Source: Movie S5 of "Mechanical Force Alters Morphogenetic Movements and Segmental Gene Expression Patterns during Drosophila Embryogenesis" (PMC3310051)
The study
The authors mechanically perturb living Drosophila embryos, by laser ablation or by pulling with magnetic tweezers on injected 100 nm paramagnetic beads, and examine nuclei, cell movements and later gene expression.

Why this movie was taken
It is one of three zoomed-in movies (a control and two force conditions) of nuclei at the cellular blastoderm stage, after cellularization. Nuclei are labelled with the histone H2B-EGFP (shown in grey). Beads were injected at the posterior end before cellularization. An electromagnet then pulls from the posterior side; in the matching figure it lies to the left of the image. The region is in the posterior half, dorsal side. From the text, this condition appears to be the lower of two coil currents (1.25 A, 2.6 min pulse). When the pulse starts and ends in the movie is not stated. Single confocal view, 20 frames, about 0.5 min apart; printed clock 0.0 to 10.1 min. Scale bar probably 10 µm, as in the matching figure.

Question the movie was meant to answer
Do the size, shape, brightness or position of the nuclei change during the recording, and if so, when and how?

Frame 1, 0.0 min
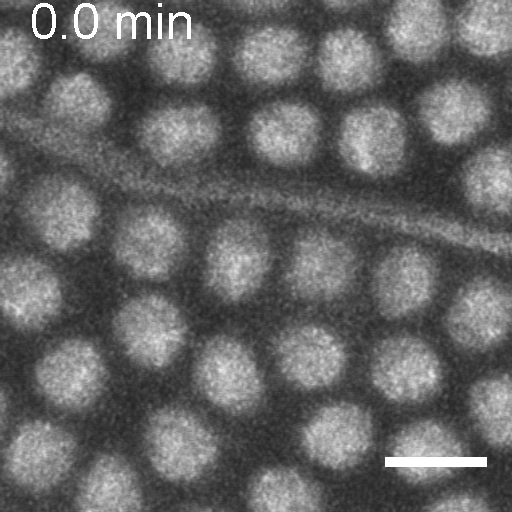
The sheet of nuclei belongs to the cellular blastoderm, the single-layered epithelium that encloses the yolk after the syncytial embryo partitions its cortical nuclei into cells. Each cell normally holds one nucleus, elongated along the apical-basal axis and positioned by microtubules and actomyosin. H2B-EGFP marks chromatin, so it reports nuclear outline and DNA compaction but not the envelope, cell membranes or cytoskeleton. The experiment asks whether force from the magnetically pulled beads at the posterior end, reaching these dorsal cells through neighbouring cells or the yolk, moves or deforms nuclei or alters chromatin.

At 0.0 min the nuclei look like interphase nuclei, presumably of cycle 14: histone signal fills each one as a fine grain, with no condensed chromosomes or mitotic figures. Most are round to slightly oval and about 6–7 µm across if the bar is 10 µm, as expected for tall nuclei cut crosswise. They lie separate from one another, with no shared direction of stretch. A faint, diffuse band runs between two groups of nuclei; it could be an early tissue fold or a wrinkle in the autofluorescent vitelline membrane, and this frame cannot decide. Some nuclei beside it are slightly dimmer, perhaps because they sit at another depth. With pulse timing unknown, I take this as the reference state, not proof of an unstressed one.

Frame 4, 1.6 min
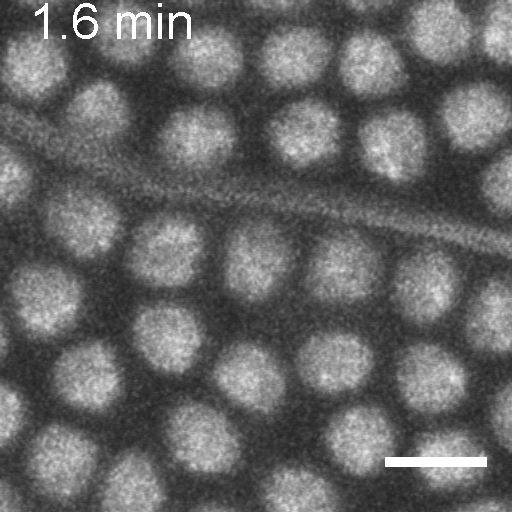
The epithelium is moving as a connected sheet, carrying its nuclei about 2 µm (if the bar is 10 µm) in 1.6 min. It gathers speed slightly, from about 1.1 µm/min to 1.6 µm/min in the last half-minute, without a sudden jump, and the direction is away from the magnet side, presumably anteriorly. Nuclei on both sides of the faint band move together and keep their neighbours, as expected when cell junctions hold the sheet together, and not when nuclei wander inside cells.

This direction is opposite to the pull, so simple dragging toward the magnet is unlikely. In wild-type embryos, dorsal posterior tissue moves anteriorly as germband extension begins, so this is probably an early phase of that. Tissue recoil, yolk flow or whole-embryo drift remain possible.

Nuclear size, outline and overall H2B-EGFP brightness show no consistent change, so the chromatin is neither condensing nor visibly deforming. The motion runs nearly parallel to the band, so it still cannot distinguish a fold from a vitelline wrinkle.

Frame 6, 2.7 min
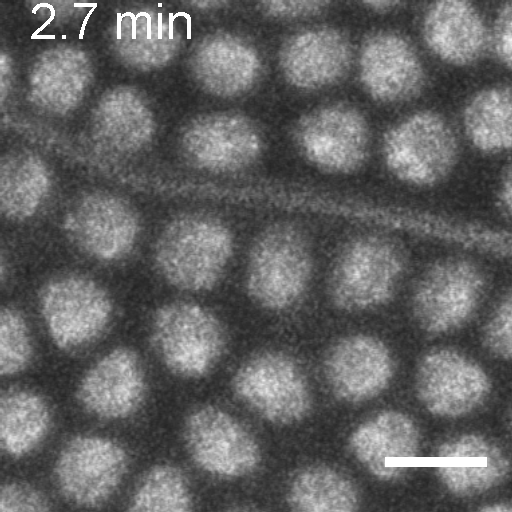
The epithelium keeps moving in the same direction, away from the magnet, and now faster: nuclei travel about 2.3 µm in 1.1 min, or roughly 2 µm/min against 1.3 before, at a similar pace through the interval. Neighbours stay together but do not move quite equally. The row just above the faint band advances roughly 0.5–1 µm farther than the next row out, so the sheet is probably shearing slightly, which rigid drift of the embryo would not produce. Acceleration fits germband extension gathering speed, though a force effect remains possible with pulse timing unknown.

The band's bend stays roughly in place as nuclei pass, which favours a vitelline wrinkle over a fold carried by the tissue.

Some nuclei change outline: one above the band looks more oval along the motion, and a few below look wedge-shaped. Without a shared axis, this suggests local crowding or a changed optical section rather than uniform stretch. H2B-EGFP shows no condensation or consistent brightness change.

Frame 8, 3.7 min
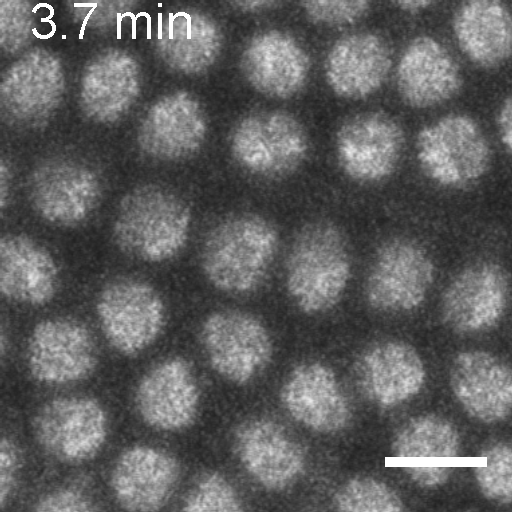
The dorsal epithelium now shortens along its direction of travel as well as moving away from the magnet. Nuclei nearest the posterior advance about 5 µm in this minute, those farthest anterior about 3 µm, so rows crossing the field become roughly 5% shorter while nuclei keep their neighbours. This gradient cannot come from rigid embryo drift alone. It fits posterior tissue pushing into slower dorsal cells, as expected when the germband extends, though the pushing tissue lies outside the view.

Motion jumps partway through: nuclei cover about 1.3 µm in the half-minute before 3.2 min and 2.8–3 µm in the one after. Much of that gain is shared across the field, so a change in magnetic force, embryo slippage or faster morphogenesis could each contribute.

Nuclei do not flatten along the compressed axis and keep their area within about 2%. Their chromatin looks different, though: the H2B-EGFP grain becomes coarser in most nuclei by about 10–20%, while mean brightness dips slightly. This could be an early rearrangement of chromatin, or a sharper optical section at a slightly different depth. The faint band vanishes by 3.2 min while nuclei on either side draw only about 0.5 µm closer, which favours a vitelline wrinkle leaving focus and also warns that depth may have changed.

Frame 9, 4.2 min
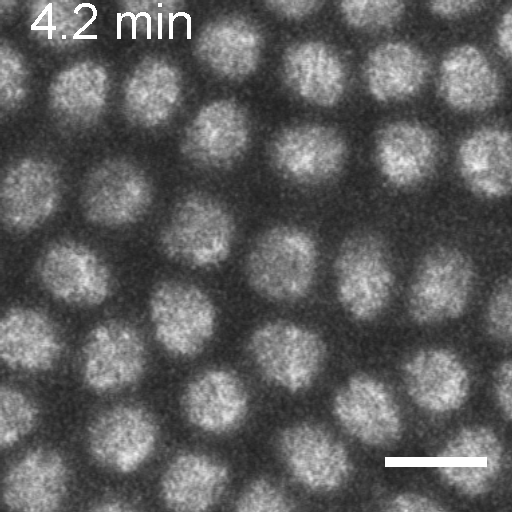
The nuclei begin to shrink as the dorsal epithelium speeds up again. Compared with 2.7 min, their cross-section is about 8% smaller and the H2B-EGFP contrast, after dipping at 3.7 min, has risen by about 6% in this half-minute, while total signal per nucleus hardly changes. Less area with brighter chromatin fits the start of nuclear compaction, though an optical section through a narrower part of each nucleus could look similar. The narrowing is so far clearer across the motion than along it, and the H2B grain stays coarse; no nucleus forms mitotic chromosomes.

The sheet carries these nuclei about 3.6–5.2 µm away from the magnet in half a minute (roughly 7–10 µm/min). Neighbours are kept, so cells are being displaced together rather than nuclei migrating within them. The posterior edge still leads the anterior by up to about 1 µm, shortening rows by another 2%. Rows below the former band also outrun those above it by about 0.5–0.9 µm, so the tissue is shearing as well as translating.

This speed matches the roughly 8 µm/min reported for the posterior germband edge in wild-type embryos (PMC13060839), so posterior tissue may be pushing these cells forward. Because most of the motion is shared, a magnetic contribution or embryo slippage cannot be excluded.

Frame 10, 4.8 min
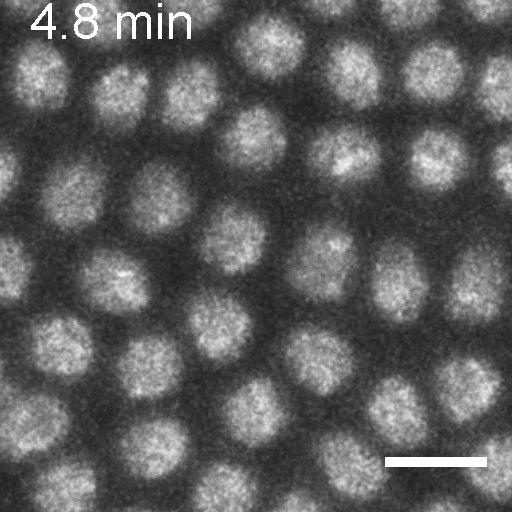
Nuclear shrinkage now spreads through the field: nearly nine in ten nuclei lose area in this half-minute, about 5–6% at the median, and H2B-EGFP contrast rises by a similar amount. Total signal per nucleus stays about constant, as expected if the same chromatin occupies a smaller area, although a shifted optical section remains possible. The nuclei stay oval in differing directions, so this is a general reduction in size rather than a common stretch.

The dorsal epithelium is still being carried away from the magnet, no longer accelerating: nuclei move about 3–4.4 µm in this half-minute (roughly 5.5–8 µm/min), slightly less than before, and keep their neighbours. Rows below the former band no longer outrun those above and now lag by about 0.3–0.5 µm, so the earlier shear was not a lasting pattern.

The sheet also spreads sideways by about 2%, with nuclei farthest below the former band shifting about 0.7 µm outward, while most rows shorten by about 2% along the motion. Its area therefore hardly changes in this interval, so the nuclear shrinkage is not simply the tissue being squeezed in plane. Tissue pushed from behind could widen this way, though changes this small could also include uneven tilt.

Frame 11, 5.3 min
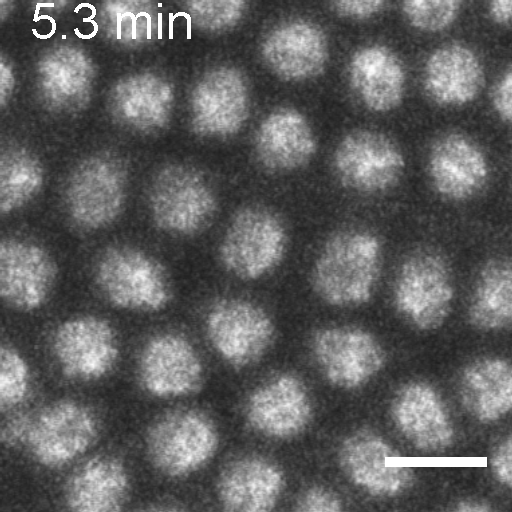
The nuclei reach their smallest size as the dorsal epithelium slows. They lose about another 5% of area, so every nucleus followed from 2.7 min is now smaller, by about 15–18% at the median, and roughly 10% narrower both along and across the motion. H2B-EGFP contrast climbs about 7% more in this half-minute, to roughly 15% above the start, with total signal per nucleus unchanged. This fits a general compaction of nuclei and their chromatin within about 1.5–2 min. It exceeds the roughly 7% loss of sheet area, so in-plane squeezing cannot explain it all; a pressure change, water loss or a shifted optical section could contribute.

The sheet still moves away from the magnet, by about 2–3 µm in this half-minute (roughly 4–6 µm/min), and neighbours are kept. Overall shortening along the motion has stopped: the top row still shortens, but some lower rows lengthen. The small sideways spread also reverses, so it was probably a wobble or tilt.

In wild-type embryos the fast phase of germband extension lasts about 30 min (PMC13060839), far longer than this burst. A shared, transient component, such as changing force or embryo slippage, was therefore probably added to tissue movement. Pulsed morphogenesis is an alternative, and without pulse timing the frames cannot separate them.

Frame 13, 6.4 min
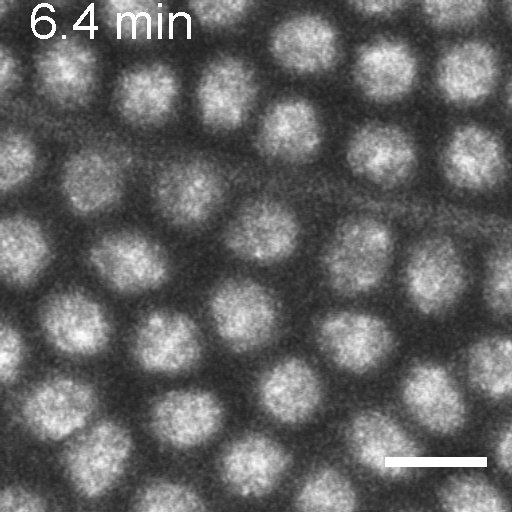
The dorsal epithelium's anterior run has largely stalled, and its nuclei stop shrinking and begin to regain size. Their area is about 4–5% above the 5.3 min minimum, still some 13–15% below the start, while H2B-EGFP contrast stays high. Nuclear shrinkage and fast displacement thus ended at nearly the same time, suggesting a shared cause.

At first most nuclei still creep about 0–1 µm away from the magnet. By 6.4 min the anterior ones have nearly stopped, while several posterior ones slip back by roughly 0.5 µm. Rows lengthen by about 4% overall, reversing part of the earlier shortening. The sheet also shifts sideways, by over 2 µm in the lowest rows but under 1 µm in the top ones, so it narrows across by a similar amount. Neighbours are kept.

Lengthening with narrowing fits elastic relaxation after posterior pushing eases. A change in magnetic force, a lull in morphogenesis or tissue tilt could each contribute.

The faint band returns within about 1–2 µm of its old place although the nuclei have travelled about 15 µm since it faded, again favouring a refocused vitelline wrinkle. Its return also means that a change of optical depth may account for part of the nuclear size change.

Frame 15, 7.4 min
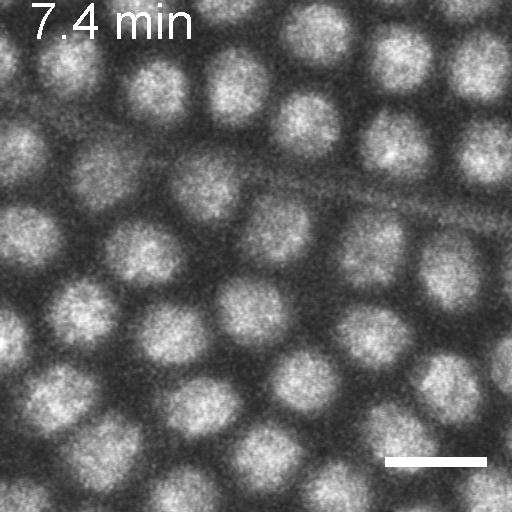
The nuclei keep regaining size while the dorsal epithelium pauses, then resumes moving away from the magnet. Nuclear area is now about 5–9% above its minimum, so the shrinkage is reversing slowly: most of it developed in about 1.5 min, but it is far from recovered after two. H2B-EGFP contrast does not fall back with it and stays about 15% above the start, without condensed chromosomes.

Until 6.9 min, anterior nuclei creep forward about 0.6 µm while several posterior ones still slip back up to about 0.4 µm, so rows lengthen another 2% or so. By 7.4 min almost every nucleus has advanced about 0.6–1.6 µm, without further lengthening. The sideways narrowing also stops: lower nuclei nearly halt while top rows still shift outward by about 0.3 µm.

A brief backward slip followed by shared forward movement fits a lull in morphogenesis with partial elastic recoil, after which the germband probably resumes extending. Changing magnetic force or embryo movement could produce a similar sequence.

Individual outlines also vary: one posterior nucleus gains a shallow notch and a central one broadens at 6.9 min, then rounds again. Local crowding or a changed section could explain both.

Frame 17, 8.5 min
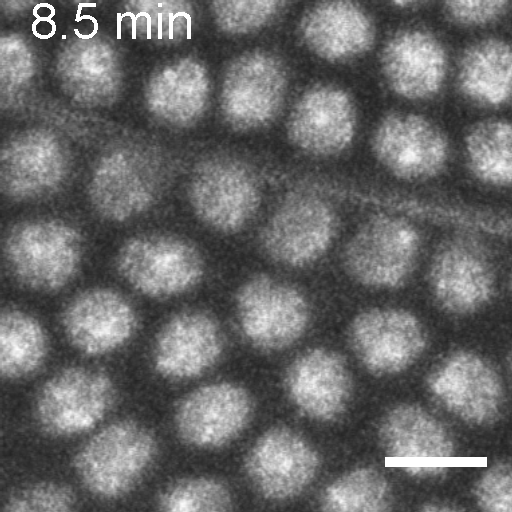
Most nuclei have regained much of their lost size: area rises about 5% in this minute and now stands roughly 15% above the 5.3 min minimum, about 5–6% below the start. The gain is shared by more than four nuclei in five and occurs both along and across the motion, so the nuclei re-expand generally rather than stretch. Shrinkage of this size was therefore largely reversible within about 3 min, whether it came from the nuclei or from the optical section. H2B-EGFP contrast remains about 15% above the start, so brightness has not returned with size.

The dorsal epithelium keeps moving away from the magnet at a modest 1–2 µm/min, carrying its nuclei about 1–2 µm with neighbours kept. No second burst follows the pause. This slow advance fits ongoing germband extension, and the earlier peak of 7–10 µm/min now looks more like a transient added to it.

The movement is not rigid. Until 8.0 min the upper rows outpace the lowest ones by about half a micrometre, which the lowest then only partly make up. Upper rows shorten by roughly 1–2%, consistent with gentle pushing from behind, while the lowest lengthen slightly.

The notched posterior nucleus becomes a smooth oval along the motion by 8.0 min, so the notch was reversible or belonged to one optical section.

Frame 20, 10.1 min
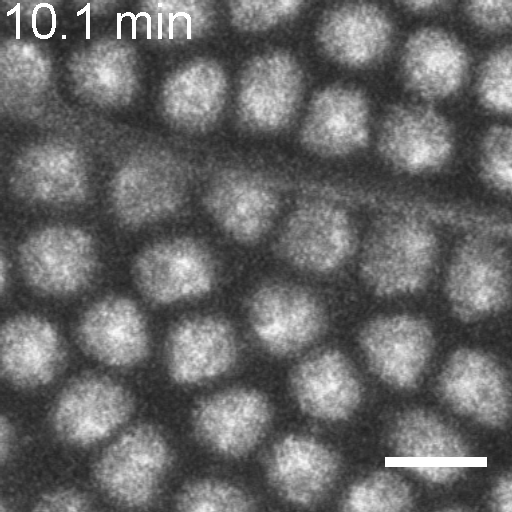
The dorsal epithelium ends the recording in slow, stop-and-go movement away from the magnet. Nuclei advance about 0.7–2 µm in 1.6 min: a small step by 9.0 min, little progress until 9.6, then about 0.7–1.2 µm in the last half-minute. Pulsed pushing by germband extension could produce such steps, as could small whole-embryo slips. Row lengths change by only 1–2%.

The nuclei no longer change measurably as a group: size levels off about 5% below the start, and H2B-EGFP contrast stays about 15% above it. A lower nucleus tapers and another squares off, without a shared axis, and no condensed chromosomes appear.

Across the movie the nuclei are displaced about 23–25 µm, of which some 13 µm falls between 3.2 and 5.3 min. They also shrink by about 15% from 3.7 to 5.3 min and mostly recover by 8.5 min. The shrinkage sets in during the displacement burst and peaks as it ends, so both may be responses to the pulse, with chromatin compacting and then relaxing in place. That burst resembles the pulse in duration, but unknown pulse timing, motion against the pull and a possible change in focal depth leave the cause unresolved. The lasting brightness gain could be retained chromatin compaction, a changed depth or a change in the imaging.

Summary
The dorsal blastoderm epithelium carries one nucleus per cell, and junctions link the cells, so its H2B-EGFP-marked nuclei report both tissue movement and nuclear state. From 0.0 to 2.7 min the sheet moved away from the magnet, presumably anteriorly, at about 1–2 µm/min with nuclei unchanged. It accelerated after 3.2 min, peaked at roughly 7–10 µm/min by 4.2 min and slowed by 5.3 min, while rows shortened by about 9% in all, as expected if tissue behind was pushing. During this burst the nuclei shrank: after the histone grain coarsened at 3.2–3.7 min, area fell by about 15–18% to a minimum at 5.3 min and H2B-EGFP contrast rose by about 15%. Around 6.4 min the advance stalled and rows lengthened by about 4%, resembling elastic recoil, and nuclei began to re-expand, reaching about 95% of their first area by 8.5–10.1 min. Slow, uneven forward motion resumed by 7.4 min.

Neighbours mostly stayed together, so cells were displaced as a sheet. The direction fits germband extension, whose posterior edge moves at about 8 µm/min in wild type (PMC13060839), but a two-minute burst is much shorter than its 30 min fast phase. The faint band is probably a vitelline wrinkle.

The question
Yes, position, size and brightness change. Nuclei travel about 23–25 µm away from the magnet, fastest from 3.2 to 5.3 min. Their cross-section shrinks from about 3.7–4.2 min, is smallest at 5.3–5.8 min (compare 2.7, 5.3 and 8.5 min) and largely recovers by 8.5 min. The narrowing is similar along and across the motion by 5.3 min, so there is no common stretch; individual shapes vary without a shared axis. H2B-EGFP contrast dips slightly at 3.7 min, rises to 15–20% above the start by 5.3–5.8 min and stays about 15% up. Total signal per nucleus is nearly constant during the shrinkage, fitting compaction, and later ends about 8% higher. No mitotic condensation occurs. In the other force movie of the study, nuclei also begin shrinking at about 3.7 min, but to about 60% of their area and without recovery. In the control, area changes by under 3% in the first 10 min and no such burst occurs. This supports a link to force, but pulse timing is unknown and a change in optical depth could add to the effect.

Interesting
1. Nuclei shrink within about 2 min and re-expand over about 3 min. The size change is well supported, its meaning less so: reversible compaction fits smaller area at constant total signal, but the band fades and returns over nearly the same period, so focus shifted too. Z-stacks with an envelope marker would separate volume change from vertical movement.

2. The fast burst (3.2–5.3 min) runs against the pull, lasts about as long as the pulse and begins at nearly the same clock time as a displacement in the other force movie, where the sheet later moved back. It could be tissue displaced by internal flow, embryo slippage or accelerated extension. Synchronised coil current, a vitelline reference mark and bead-free controls would test this.

3. Brightness does not reverse with size. Chromatin could retain some compaction after the nucleus re-expands, or depth or imaging may have changed. Confidence is low; repeated pulses with a reference fluorophore would test it.

